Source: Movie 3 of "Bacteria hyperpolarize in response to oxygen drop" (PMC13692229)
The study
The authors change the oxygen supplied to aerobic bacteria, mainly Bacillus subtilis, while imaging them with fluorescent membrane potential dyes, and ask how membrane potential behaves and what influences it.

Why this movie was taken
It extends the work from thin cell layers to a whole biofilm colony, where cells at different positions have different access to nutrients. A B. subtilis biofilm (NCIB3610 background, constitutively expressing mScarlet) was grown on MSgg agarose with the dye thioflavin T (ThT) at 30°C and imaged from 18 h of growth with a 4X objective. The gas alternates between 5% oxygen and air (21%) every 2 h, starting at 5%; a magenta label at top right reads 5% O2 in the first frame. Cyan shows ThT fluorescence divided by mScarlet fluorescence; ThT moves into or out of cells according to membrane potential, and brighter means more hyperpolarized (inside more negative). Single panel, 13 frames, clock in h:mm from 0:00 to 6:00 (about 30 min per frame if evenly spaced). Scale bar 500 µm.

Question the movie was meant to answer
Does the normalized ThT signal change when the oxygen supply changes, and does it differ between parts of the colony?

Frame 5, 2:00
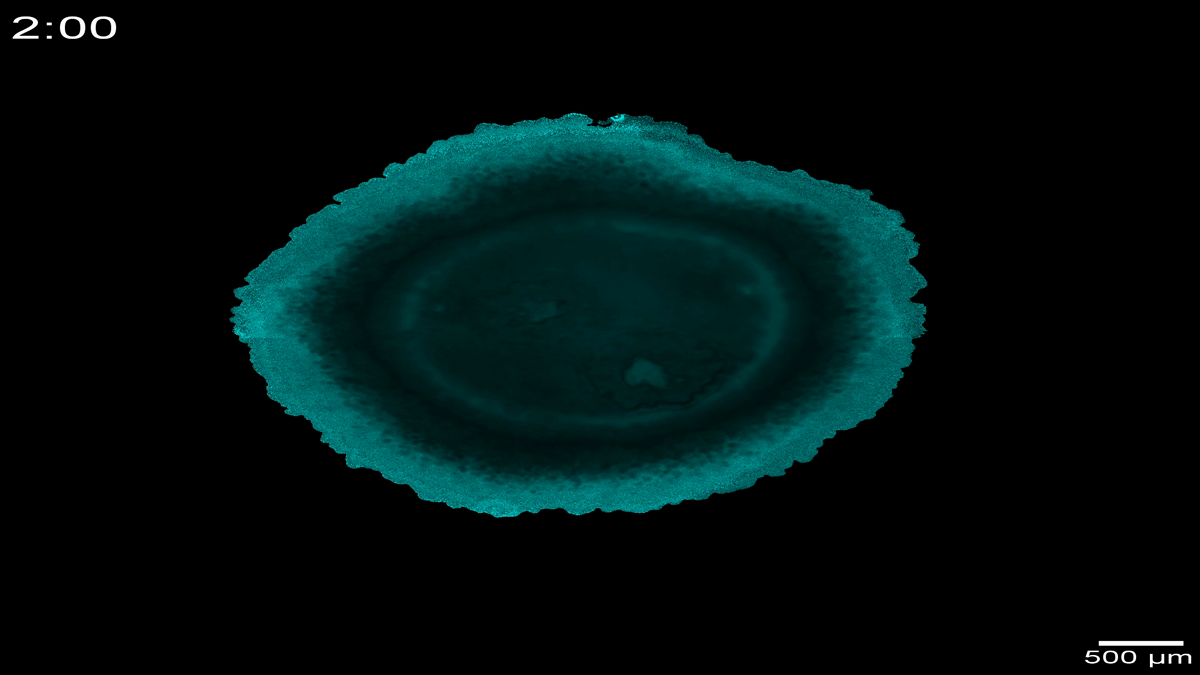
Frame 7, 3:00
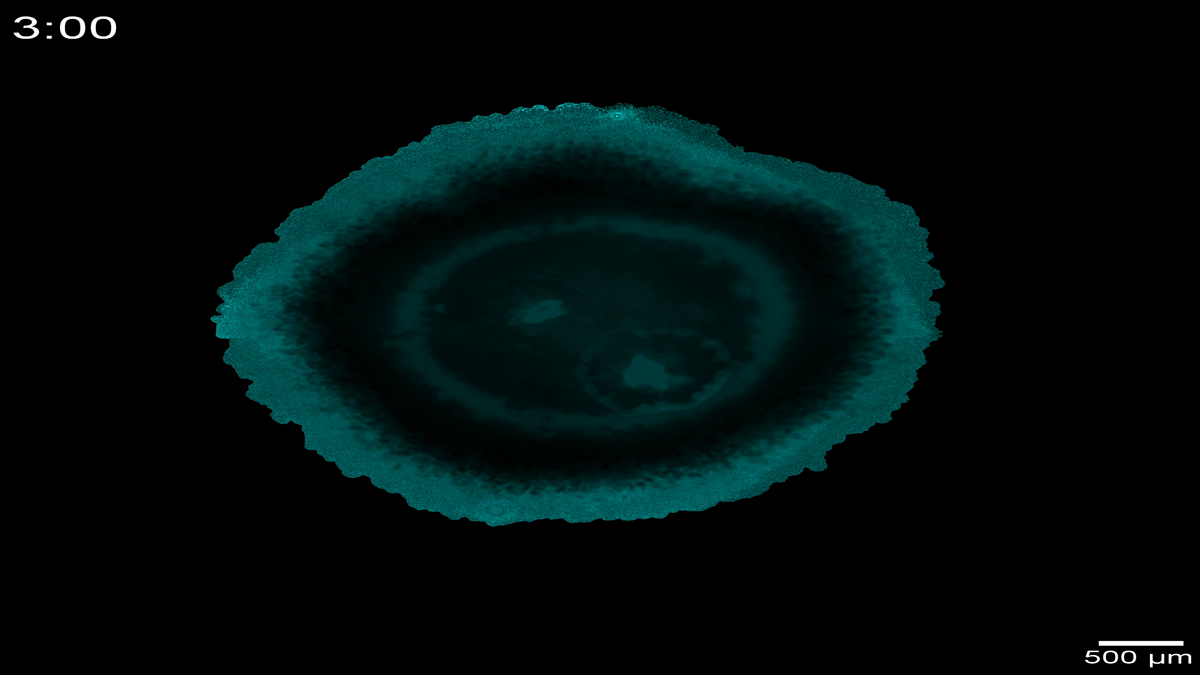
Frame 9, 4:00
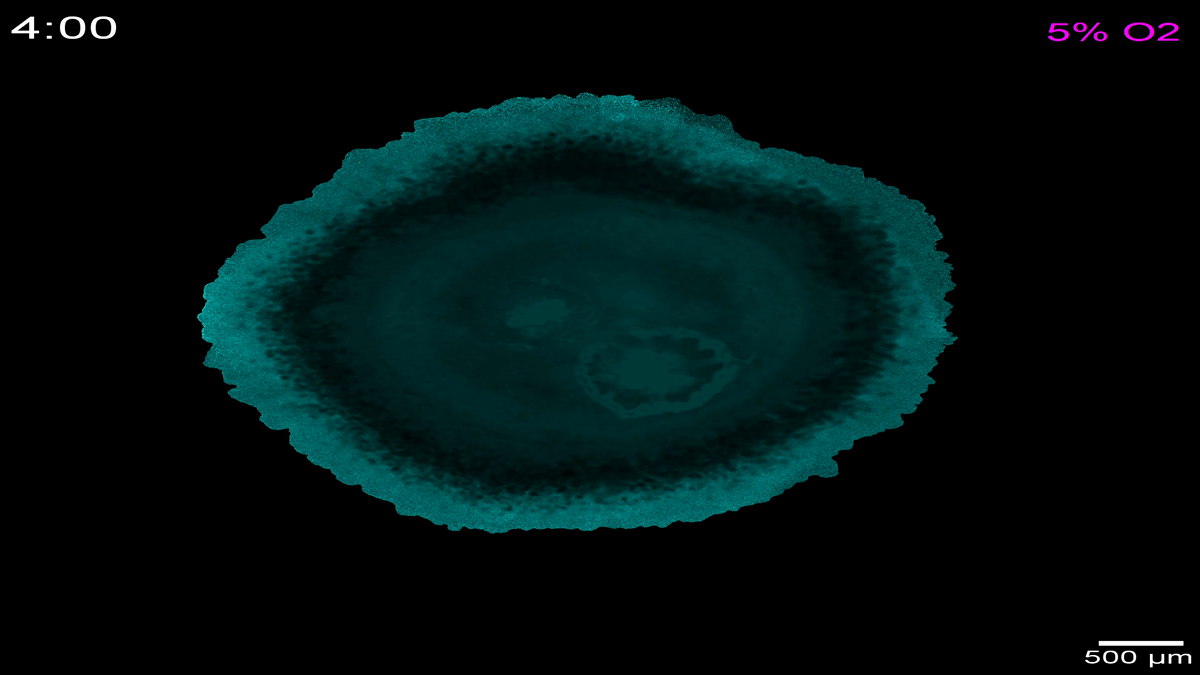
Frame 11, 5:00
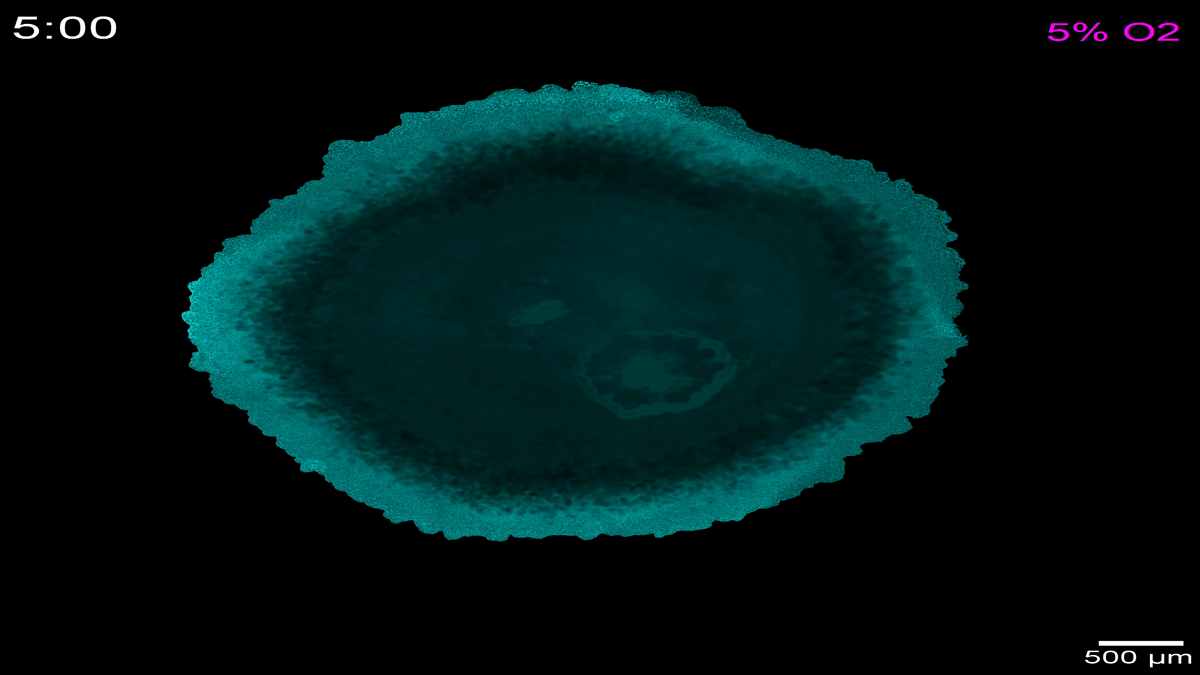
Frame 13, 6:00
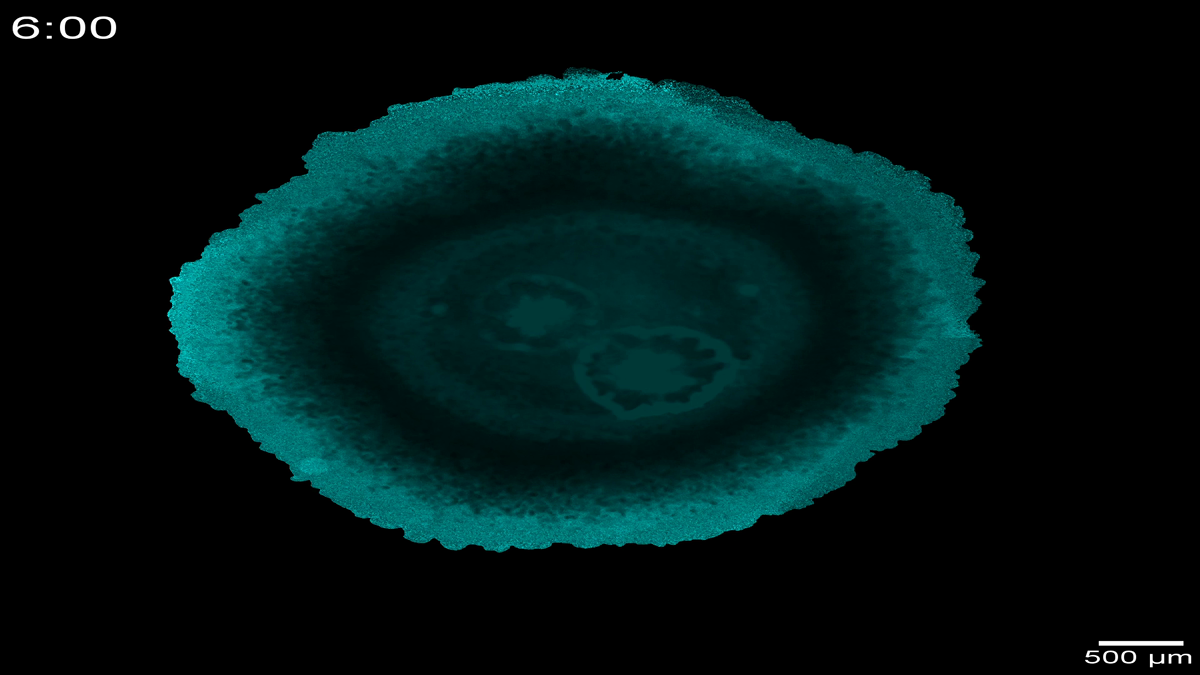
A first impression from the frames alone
The largest voltage swing is in an intermediate annulus, not at the edge or in the centre. Seen: between 1:30 and 2:30 cells behind the outer band go from a bright second ring to near black, while the edge dims moderately and the inner ring keeps most of its signal. A dark annulus re-forms at 6:00, further out than at 2:00. Inference: sensitivity to oxygen peaks where cells are alive but short of nutrients, for example where respiration and nutrient supply are balanced, and this physiological zone partly follows the expanding edge. A simple gradient in dye access would more naturally give a response that changes steadily with radius.

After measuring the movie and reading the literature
Band behind colony edge responds most to oxygen
In one bacterial colony, switching from low oxygen to air lowered the normalized voltage-dye signal proportionally most in a ring well behind the growing edge, and that ring stayed nearly in place while the edge moved outward.

Three tests that a mechanism needs could not be run: separate ThT and mScarlet channels, local oxygen or nutrients, and a second biofilm. What follows is one colony, three gas switches.

When the gas goes from 5% oxygen to air, the normalized dye signal drops everywhere, but a band 1380-1520 um from the centre drops to 11% in two hours. The moving rim keeps 59% and the centre 64%. With the window fixed from the first switch, the band has a larger fold change than the moving edge in 24/24 sectors at each of the three switches, and larger than the centre in 23-24/24. It ends darker than the centre in 24/24 sectors at the first switch, which no display offset can create; at the second switch only 6/24 cross.

Several results narrow the claim. During the first low-oxygen period the band did not lead (8/24 against the moving edge). In absolute grey levels it loses to the moving edge on return to 5% (0/24), and to cells of the old edge band by 3:30 (2/24). So the claim concerns proportional change at the switches. The band also barely follows the edge: 127 um outward against 373 um.

The companion movie gives a hint. Under 5% oxygen, phase change peaks at 1603 um, and the band sits on its inner flank. In air a dip in phase change forms at the band, in 24/24 sectors at 3:00 and 3:30, matching the dye minimum around the colony (partial r 0.83-0.85, rotated null at most 0.34). But the dip is missing at 2:00 and almost missing at 6:00, when the band is dark. It is therefore not required for the dark ring.

My best guess, at 0.45, is a transition zone where cell density lets local oxygen cross a critical level. Nutrient shortage is untested. Rivals are the mScarlet denominator, which needs oxygen to mature and is lost in old biomass of related strains, and an inherited structure next to the probable inoculum rim. The ninefold fall and quick partial refill argue against mScarlet alone.

The paper defines the same ratios for Fig. 5f and says the edge changes most. No main or Extended Data figure could be opened; both supplements contain only modelling and tables. The panel probably shows this band, and 'edge' may include it. Oxygen-linked voltage zones are known in gonococcal colonies. What remains is the band's position and near-stationarity. Plotting raw ThT and mScarlet by radius would decide whether it is voltage.

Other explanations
1. Denominator effect (0.2 as main cause; some contribution likely). The image is ThT/mScarlet; mScarlet needs oxygen to mature (established knowledge), and interior mScarlet is depleted in the same lab's sporulating strains. Against: a ninefold fall in 2 h would need mScarlet to rise ninefold, and the three- to fourfold rise at 4:00 would need most of it to vanish in one frame. Untested: the mScarlet strip (Extended Data Fig. 5a) was not available.
2. Fixed structure, such as thickness or the inoculum rim (0.2). For: the bright inner ring stays near 1060-1100 um, close to this lab's 1.14 mm initial radius, so is probably the inoculum rim (inference); annulus position correlates with it by sector (r=0.74-0.76); the annulus moves only a third as far as the edge. Against: it moves 127 um outward and no dark ring is seen at 1:30. Thickness not measured.
3. Non-voltage ThT signal (matrix, dead cells, spores) hiding responses in the centre (0.3 as contributor, not exclusive). ThT not reporting voltage is documented for spores (abstract only). Does not explain why the moving edge keeps 59%.
4. Response proportional to growth rate, as the paper proposes. For: absolute loss follows pre-switch phase change (rho 0.90, frames 4->6) and fold loss also correlates (0.77), though initial brightness is a confounder; with phase change taken in air the correlations fall to 0.60-0.70 and 0.36-0.47. Against: fold extremum at 1412-1444 um lies inward of the growth peak at 1603 um.
5. Steady dye-access gradient (0.05): does not naturally give a reversible, non-monotonic ring.

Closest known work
Nearest independent paper: PMC9847958 (opened, passages and results; Neisseria gonorrhoeae colonies). A hyperpolarized shell starts at the centre, travels outward and stops a few micrometres from the periphery, tracking a modelled oxygen iso-line, with growth arrest and depolarization behind it. Same: non-monotonic radial voltage zone linked to oxygen. Differs: species, scale, spontaneous and not gas-switched, a shell of hyperpolarization and not a zone of largest change.
PMC13692229 (opened; source): same data and the same ratio defined in Fig. 5f; assigns the most change to the edge.
PMC12919038 (opened; same lab): vegetative rim, sporulating interior, inoculum-rim effects and interior mScarlet loss; no voltage or oxygen switch in the passages read.
PMC12694845 (opened, passages; same lab): model of potassium/voltage oscillations; no oxygen annulus in the passages read.
Left as new: in B. subtilis under gas switching, the proportional change peaks in a nearly stationary band inside the growth peak, one colony only.

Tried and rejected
- 'The annulus travels with the edge': rejected, 127 um against 373 um.
- 'Largest swing' in absolute units: fails on return to 5% (0/24 v moving edge) and against same-place old-edge cells by 3:30 (2/24).
- Largest fold in every interval: fails in the first 5% period (8/24 v moving edge).
- Display offset or clipping as sole cause: rejected. My first draft compared an offset annulus with an un-offset edge and overstated the weakness; corrected.
- Rank crossing as offset-proof evidence at the second air switch: fails (6/24).
- Colony shape as cause of the ThT/phase match: rejected for 3:00 and 3:30, not for 2:30.
- Phase dip as a constant companion of the dark ring: rejected (0/24 at 2:00, 3/24 at 6:00).
- mScarlet, nutrients, oxygen, thickness: not testable with the files given.

